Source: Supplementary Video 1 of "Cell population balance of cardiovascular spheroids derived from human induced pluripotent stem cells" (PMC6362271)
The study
The authors differentiate human iPSK3 induced pluripotent stem cells (made from foreskin fibroblasts) towards cardiac and vascular cells, in flat 2D cultures and in 3D spheroids, and test how seeding density and drugs that alter YAP localisation affect the outcome.

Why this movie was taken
It is part of the basic description of the 2D culture. Cells on Geltrex-coated plates were differentiated; the text cites the movie with the Wnt activation/inhibition protocol (CHIR99021, then IWP4), but the exact dose for this clip is not given. The supplement says day 20 of differentiation, whereas the text cites the movie for day 15. It is a single greyscale panel, apparently phase contrast (not stated), with no fluorescent marker and no drug treatment mentioned. No clock, frame interval or scale bar is given. The file has 890 frames. The rounded structure near the centre is not identified by the paper.

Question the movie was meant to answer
What, if anything, do the cells in the differentiated monolayer do during the clip, where in the field, and with what timing?

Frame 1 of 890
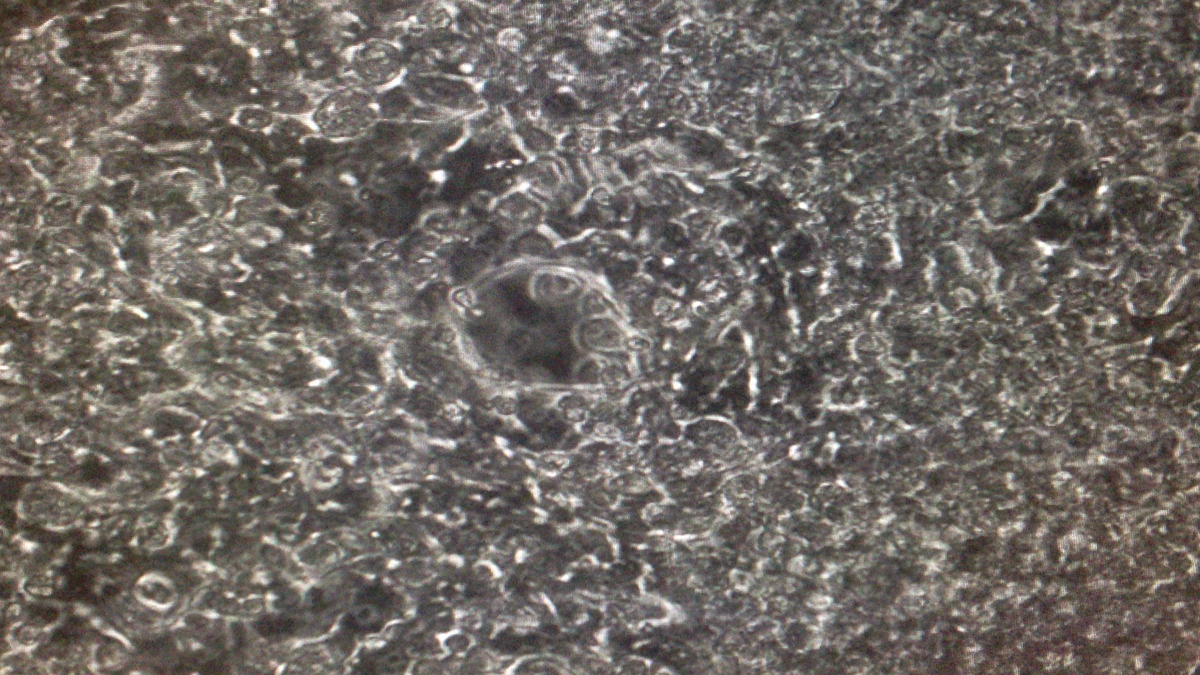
The iPSK3 cells have been carried through mesoderm and towards heart fate, by Wnt activation with CHIR99021 and then Wnt inhibition with IWP4, and now form a dense, uneven sheet on Geltrex. In other hiPSC cultures this protocol gives cardiomyocytes mixed with stromal and vascular-type cells. Such cardiomyocytes often fire spontaneously: the membrane depolarises, calcium enters and triggers further release from the sarcoplasmic reticulum, myosin pulls on actin in the sarcomeres, and the cell relaxes as calcium is pumped away. Gap junctions pass the depolarisation on, while adhesions pull passive neighbours along. The clip asks whether this sheet moves, where, and in what rhythm.

Here the cells are packed and probably layered, since bright, refractile borders and rounded bodies overlap with few clear cell outlines. Near the centre, a thin, curved rim encloses a darker, smoother space, with several round bodies along its inner edge. It could be a fluid-filled cyst or lumen, or a gap bordered by stretched cells; the paper does not identify it, and nothing here shows that it is vascular. Sarcomeres cannot be resolved and no marker reports cell type, so this still frame cannot tell which cells are cardiomyocytes or whether any are contracting.

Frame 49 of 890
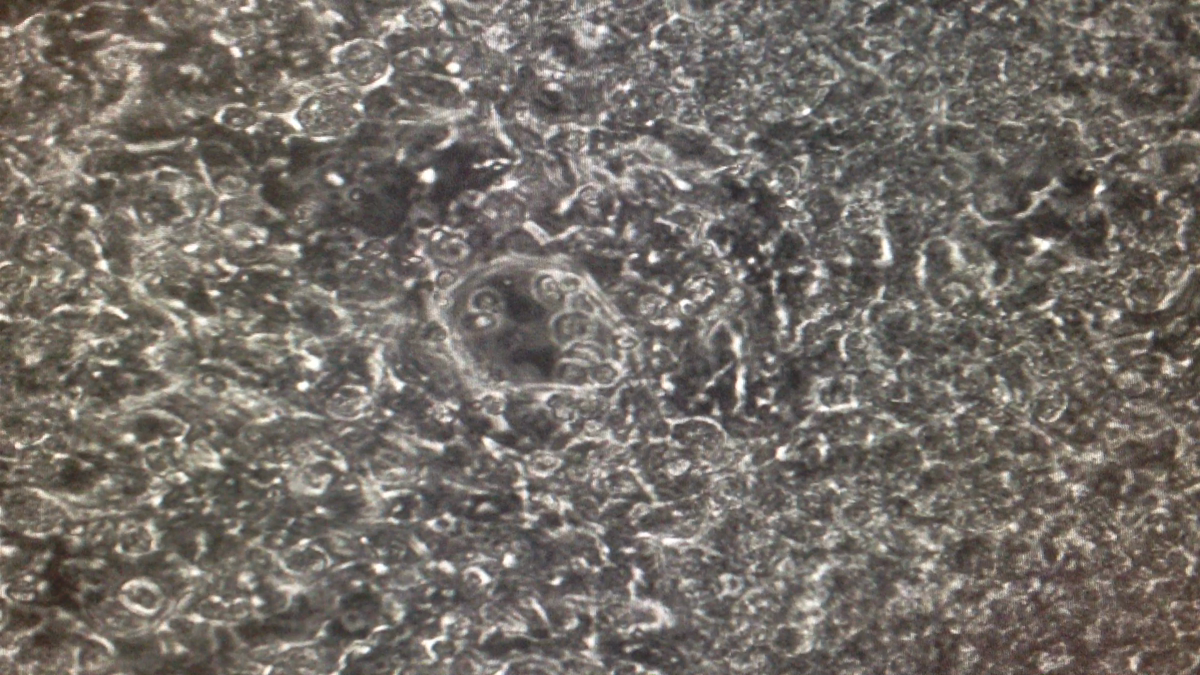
The sheet is already finishing a contraction as the clip opens, and then rests. At frame 1 the near wall of the central cavity is drawn to a corner, with a small ringed body on it and a bright point just inside. Over roughly the next 20 file frames the wall eases into a smooth curve and moves back toward the opposite wall, while cells farther out on both sides of the cavity spread apart again. Only stretched tissue letting go would move neighbours by different amounts like this; stage drift carries every cell together. A relaxing cardiomyocyte twitch is the likeliest cause, although its onset precedes the clip.

A round cell outside the rim becomes clear by about frame 9, and paired round bodies inside the cavity by about 19. Their return in step with the recoil suggests the pull had tilted or shifted them out of focus, which supports a structure with depth; cells moving in or dividing would be far too slow.

From about frame 25 to 49 neighbouring cells keep their spacing apart from slow shared drift, as in a pause before the next beat.

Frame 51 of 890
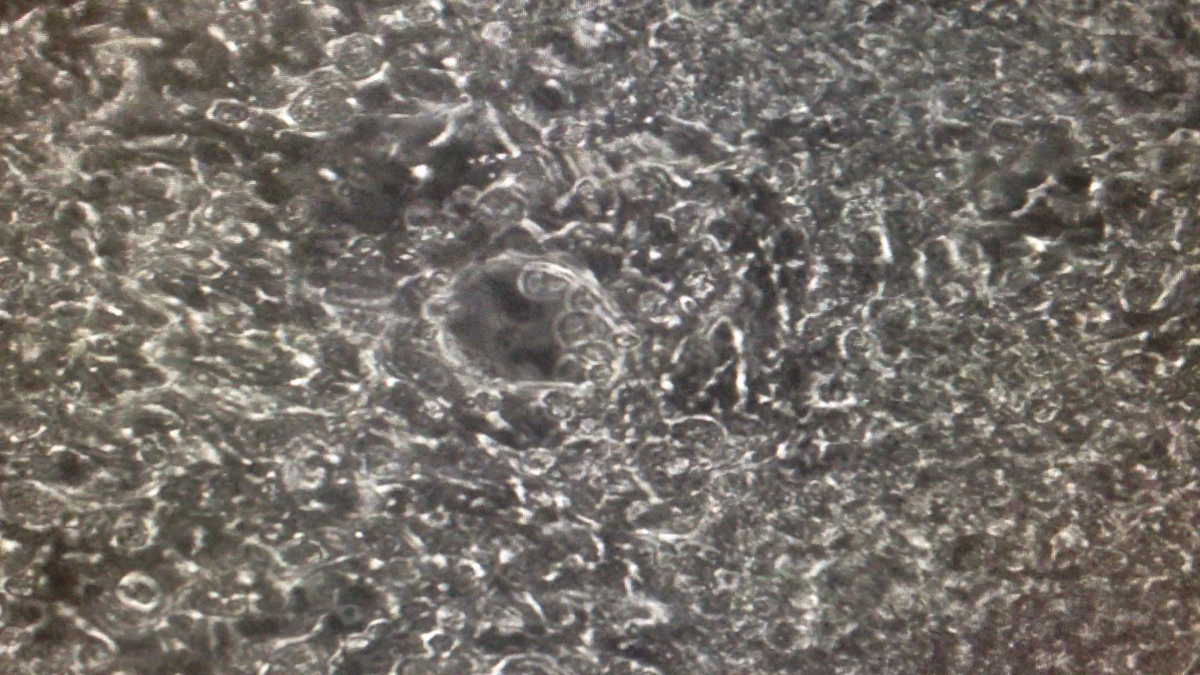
The sheet now makes an abrupt movement, the shortening phase of what is probably a cardiomyocyte twitch, and much of the visible sheet takes part. Within two file frames, cells beside and above the cavity shift away from it and draw its near wall outward, while cells beyond the opposite wall lag or shift the other way once the shared displacement is set aside. On each side of the cavity cells draw closer together, and the tissue holding the cavity is pulled wider. Drift would carry every cell equally, and migration or division would be far too slow.

This pattern suggests two shortening regions flanking a passive, stretched patch, rather than one small contractile spot at the wall. Cells next to the near wall line up as strands toward the neighbouring sheet, as if the pull reaches the wall through junctions and matrix.

Round bodies inside that wall and a round cell outside fade together, probably tilted or lifted out of focus. The preceding stillness fits a pause between beats.

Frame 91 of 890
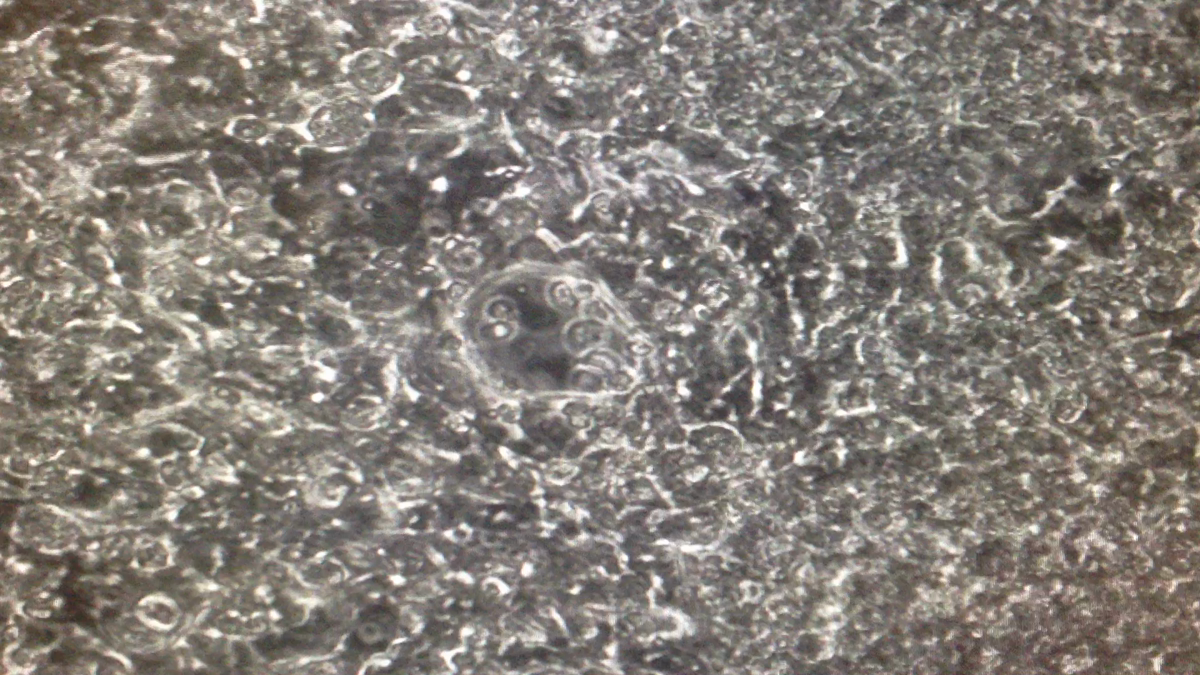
The sheet relaxes. The near wall of the cavity returns toward the opposite wall, and the crowded cells on both sides of the cavity spread back to their earlier spacing, over and above the shared drift of the field. Release is slower than the pull: the tissue is most deformed near frames 57–59, about half recovered by 67, and mostly recovered by 69–75, after which it changes little. A fast pull and slower release fit a cardiomyocyte twitch, in which calcium is pumped back into the sarcoplasmic reticulum and out of the cell, crossbridges detach, and stretched neighbours and matrix spring back.

The round cell outside the wall reappears by about frame 73, and the paired bodies inside by 79, sharpening by 83 to 91. They were therefore not lost; the tissue probably tilted or lifted them out of focus and then settled, although refocusing could contribute. With the recoil that opened the clip, this is the second release, but two are not yet a rhythm and the contracting cells remain unidentified.

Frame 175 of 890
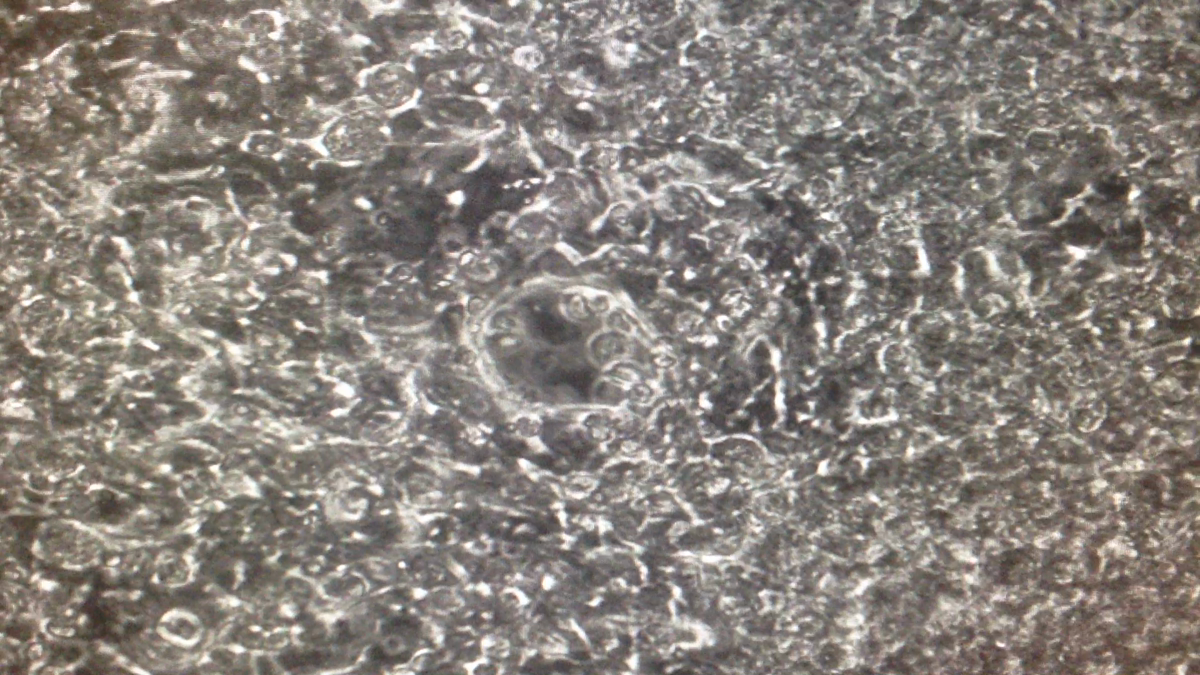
The sheet repeats the pull and recoil, making rhythmic cardiomyocyte contraction much more likely than a one-off disturbance. It is at rest through about frame 107 and shortens at 109–111, when the cavity's near wall is drawn toward the same neighbouring sheet and the paired bodies vanish. Deformation peaks by 115–119, is half released by about 125–129, and the pair returns by 139, slightly after the wall, so the cavity contents probably settle into focus last. Cells beyond the opposite wall shift the other way in the same beat and recoil with it, so contraction is not confined to one side.

A third twitch begins just after frame 171. By 175 the wall has started to move outward and the paired bodies are fading, although the round cell outside is still visible: the tissue is partway through shortening.

Onsets about 60 and 63 file frames apart would fit pacemaker-like depolarisation spreading through coupled cells, though regularity and beats per minute remain unknown.

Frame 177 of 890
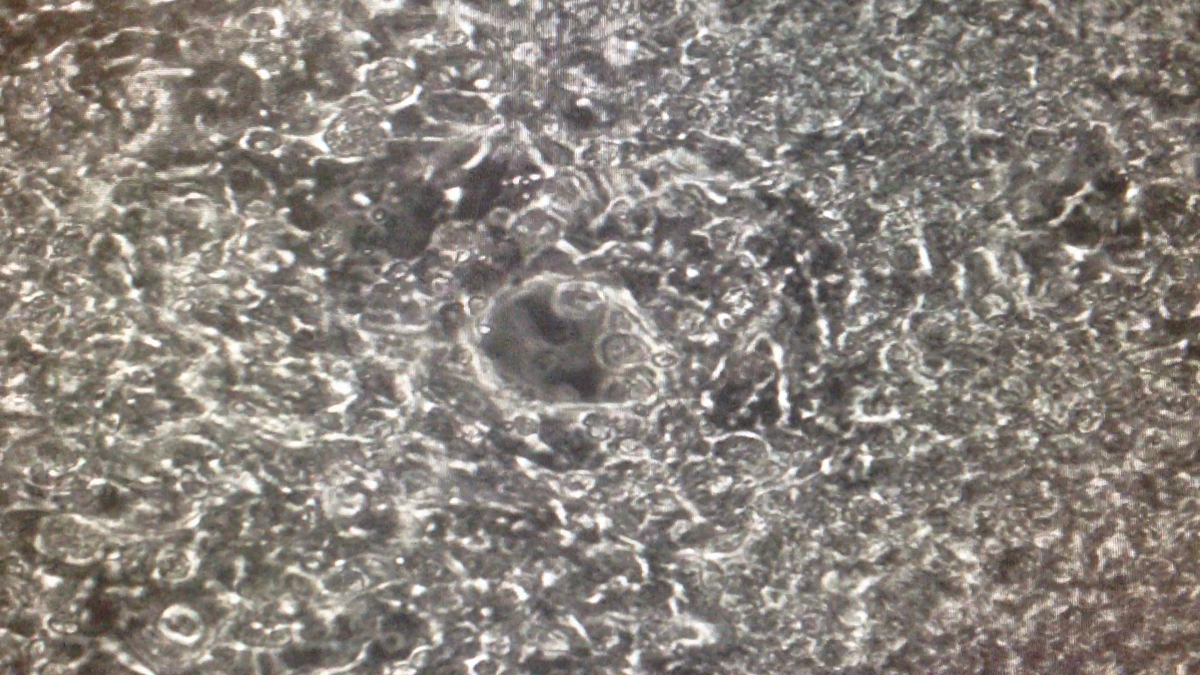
The sheet is in the rapid shortening phase of its third twitch. Between frames 175 and 177 cells in the neighbouring sheet shift farther from the cavity and its near wall is drawn outward. Cells beyond the opposite wall move the other way relative to the field, and cells on both flanks crowd together while the cavity region widens. The paired bodies, already fading at 175, vanish as in the earlier pulls. No lead of one flank over the other is visible, as expected if excitation crosses the field faster than the movie can sample.

Round bodies across the cavity also shift or lose their sharp outlines, so the pull probably disturbs the contents and depth of the whole structure through its wall or fluid.

Pulls now begin near frames 49, 109 and 172, giving intervals of about 60 and 63 file frames. That fits spontaneous pacemaking in coupled cardiomyocytes, although three onsets cannot establish regularity and no clock gives a rate.

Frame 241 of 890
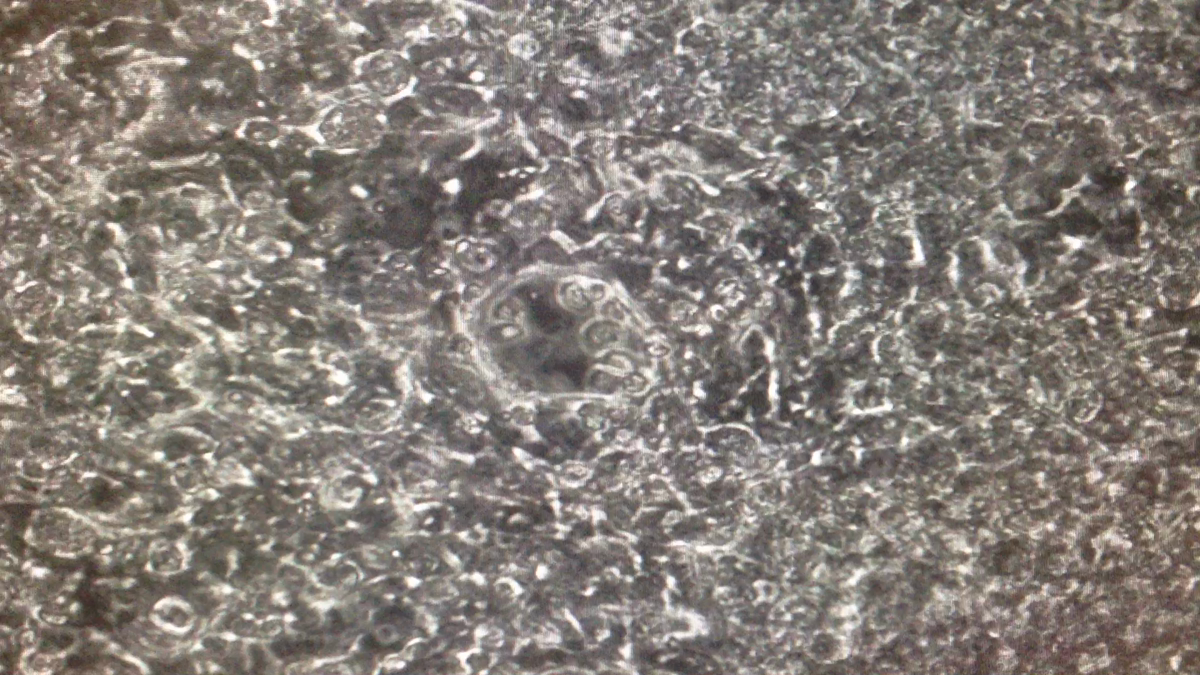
The sheet relaxes from the third twitch, rests, and begins a fourth. Release is again slower than the pull: at frame 188 the wall is still displaced and the paired bodies are missing. The round cell outside the rim is back by about 195–198, and the pair by 205, sharp by 209. This repeated order supports elastic recoil of the wall followed by resettling of the cavity contents. The tissue then holds still through about frame 237, as expected if calcium has been cleared and the cells await the next depolarisation.

At frame 241 shortening has just started. Cells on both flanks have begun to draw together, the tissue around the cavity has widened by about a quarter of a full beat, and the pair is fading while the outer cell stays visible, much as during the early third pull. The onset, near 238, comes about 66 file frames after the last, strengthening the case for pacemaker-like activity, with this interval slightly longer than the first two.

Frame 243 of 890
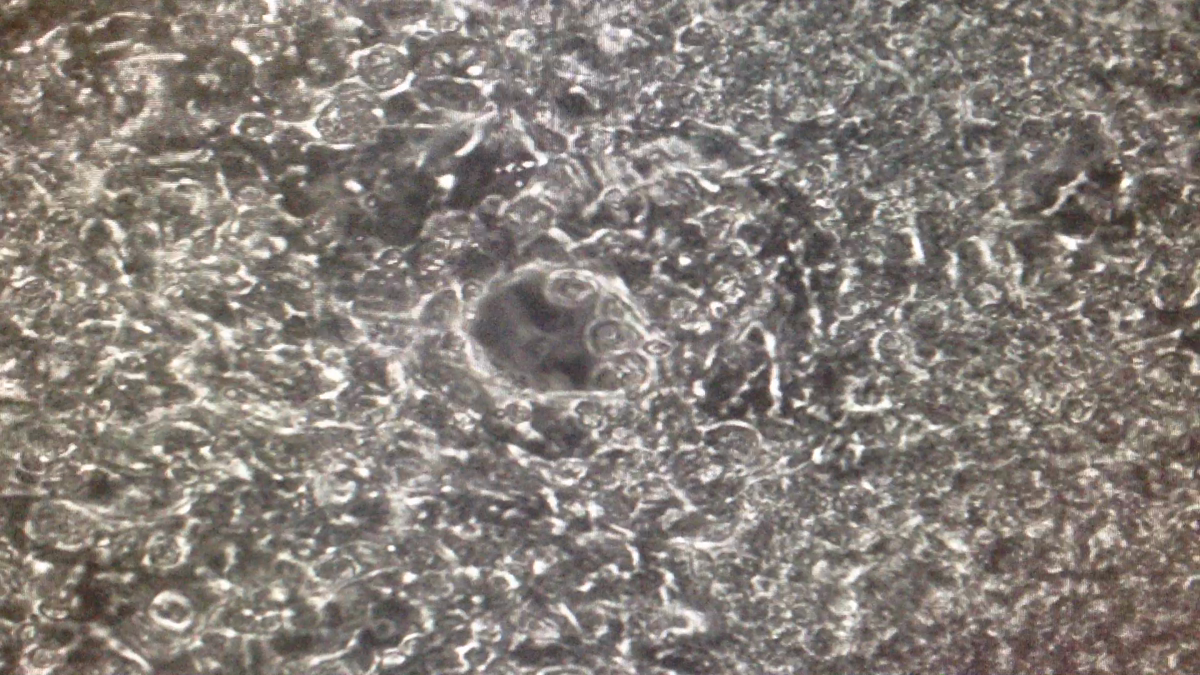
The sheet shortens fast in its fourth twitch, following the onset seen at frame 241. Within two file frames the near wall is drawn toward the neighbouring sheet and tented where strands converge on it. Cells on that side move the same way and those above move up and away, while cells beyond the opposite wall move outward relative to the field. The cavity therefore lies in tissue stretched between two shortening regions. Force probably reaches its near wall through a few taut cell or matrix links, which would explain the sharper corner there.

The paired bodies, softened but still present at 241, vanish now, and the round cell outside shifts and blurs.

Onsets near frames 49, 109, 172 and 238 are about 60, 63 and 66 file frames apart. Such near-even spacing favours automatic pacemaking in coupled cardiomyocytes over random disturbance and predicts another pull near frame 304.

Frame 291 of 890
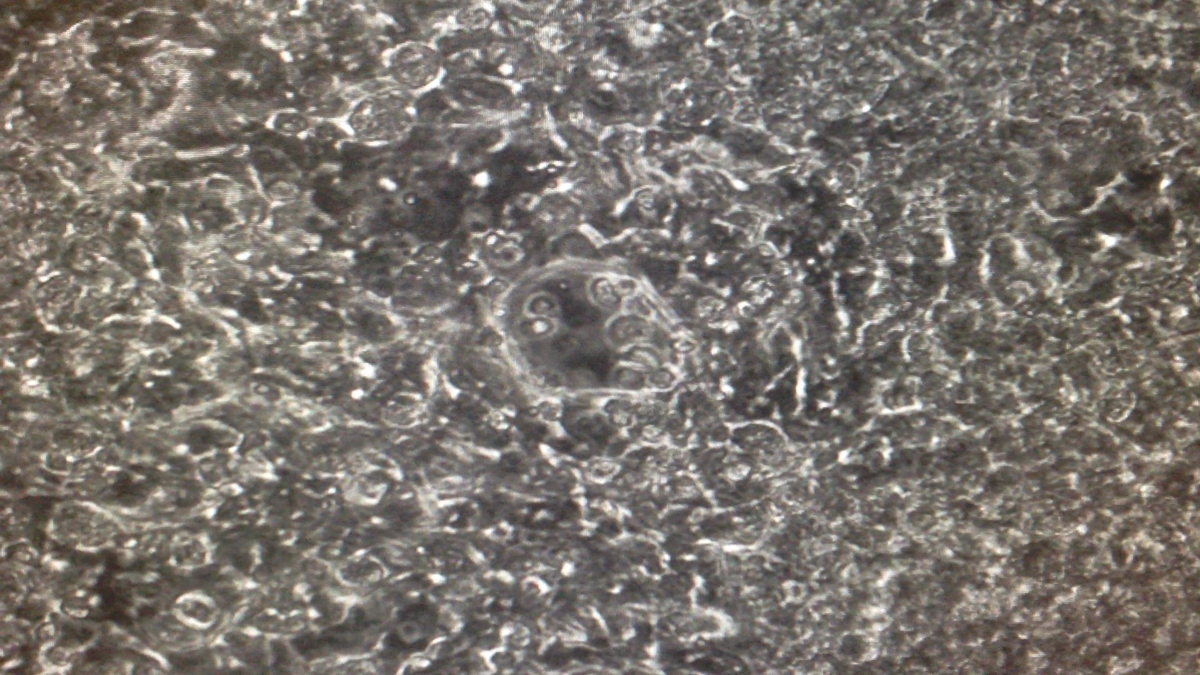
The sheet relaxes from its fourth twitch and comes to rest. Deformation peaks near frame 247, is about half released by 255–259, and has mostly gone by 261–271. The near wall loses its tented corner and becomes a smooth curve, and the crowded cells on both flanks of the cavity spread out again, as expected when crossbridges detach and stretched tissue unloads. The slower displacement carrying the whole field together is drift.

The contents recover in the same order as before: the round cell outside is clear by about 261–267, and the paired bodies by 271–275, some 33–37 file frames after onset, matching the third twitch. Small rings and a bright point near the wall at frames 251–259 are probably bodies passing through other focal planes, which favours tilt or lift over loss.

The tissue then holds nearly still through frame 291, with no early beat. This fits a diastole-like pause, but the pull predicted near frame 304 remains untested.

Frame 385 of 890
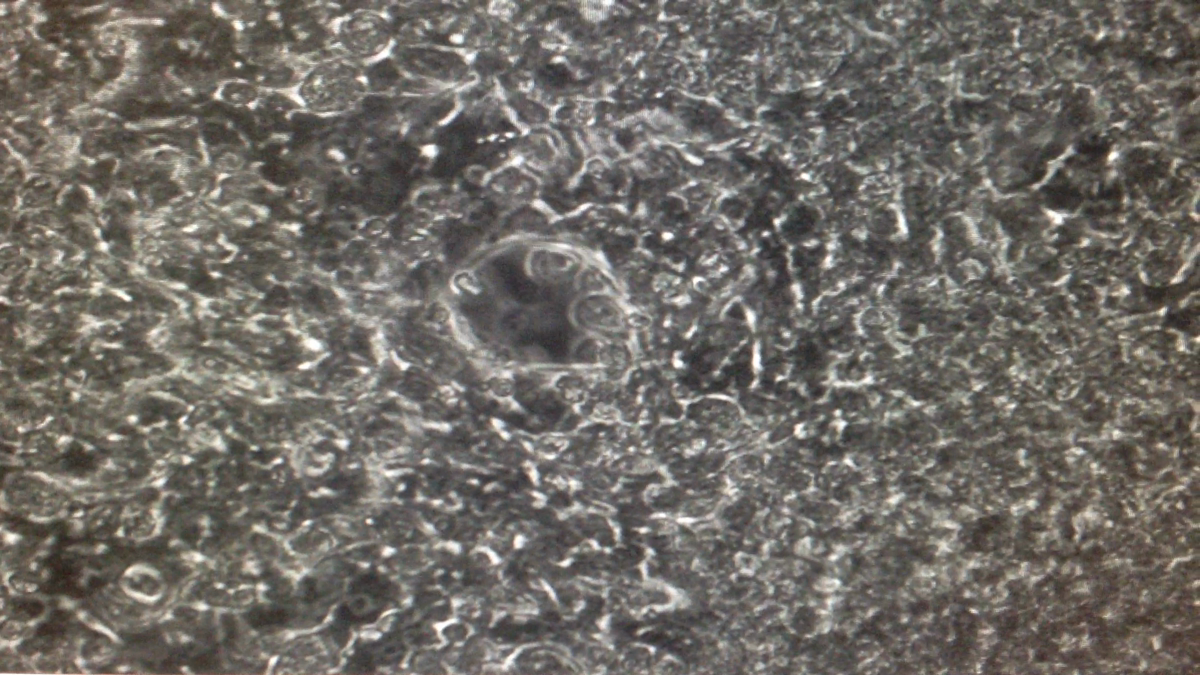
The sheet completes a fifth twitch on schedule and is caught partway through relaxing from a sixth. The fifth begins at frames 303–305, confirming the pull predicted near 304. By 307 the paired bodies have faded and the round cell outside has shifted and blurred. Deformation peaks at 311–313, the near wall is still tented toward the neighbouring sheet at 322, and wall and contents are back at rest by 354, with the pair visible from about 339.

The sixth begins at 367–369 and peaks by 375–379. At 385 the wall is still drawn to a corner, but about half the stretch around the cavity has already been released. Intervals of about 66 and 64 file frames match the earlier spacing, as expected if automatic depolarisation is pacing coupled cardiomyocytes, though the pacemaker site remains unknown.

Bright, curved bodies appear against the tented wall at both 322 and 385. They may be the resting pair carried and tilted with the wall, which would make 'vanishing' mainly a change of position and focus. The larger shift of the whole field is drift.

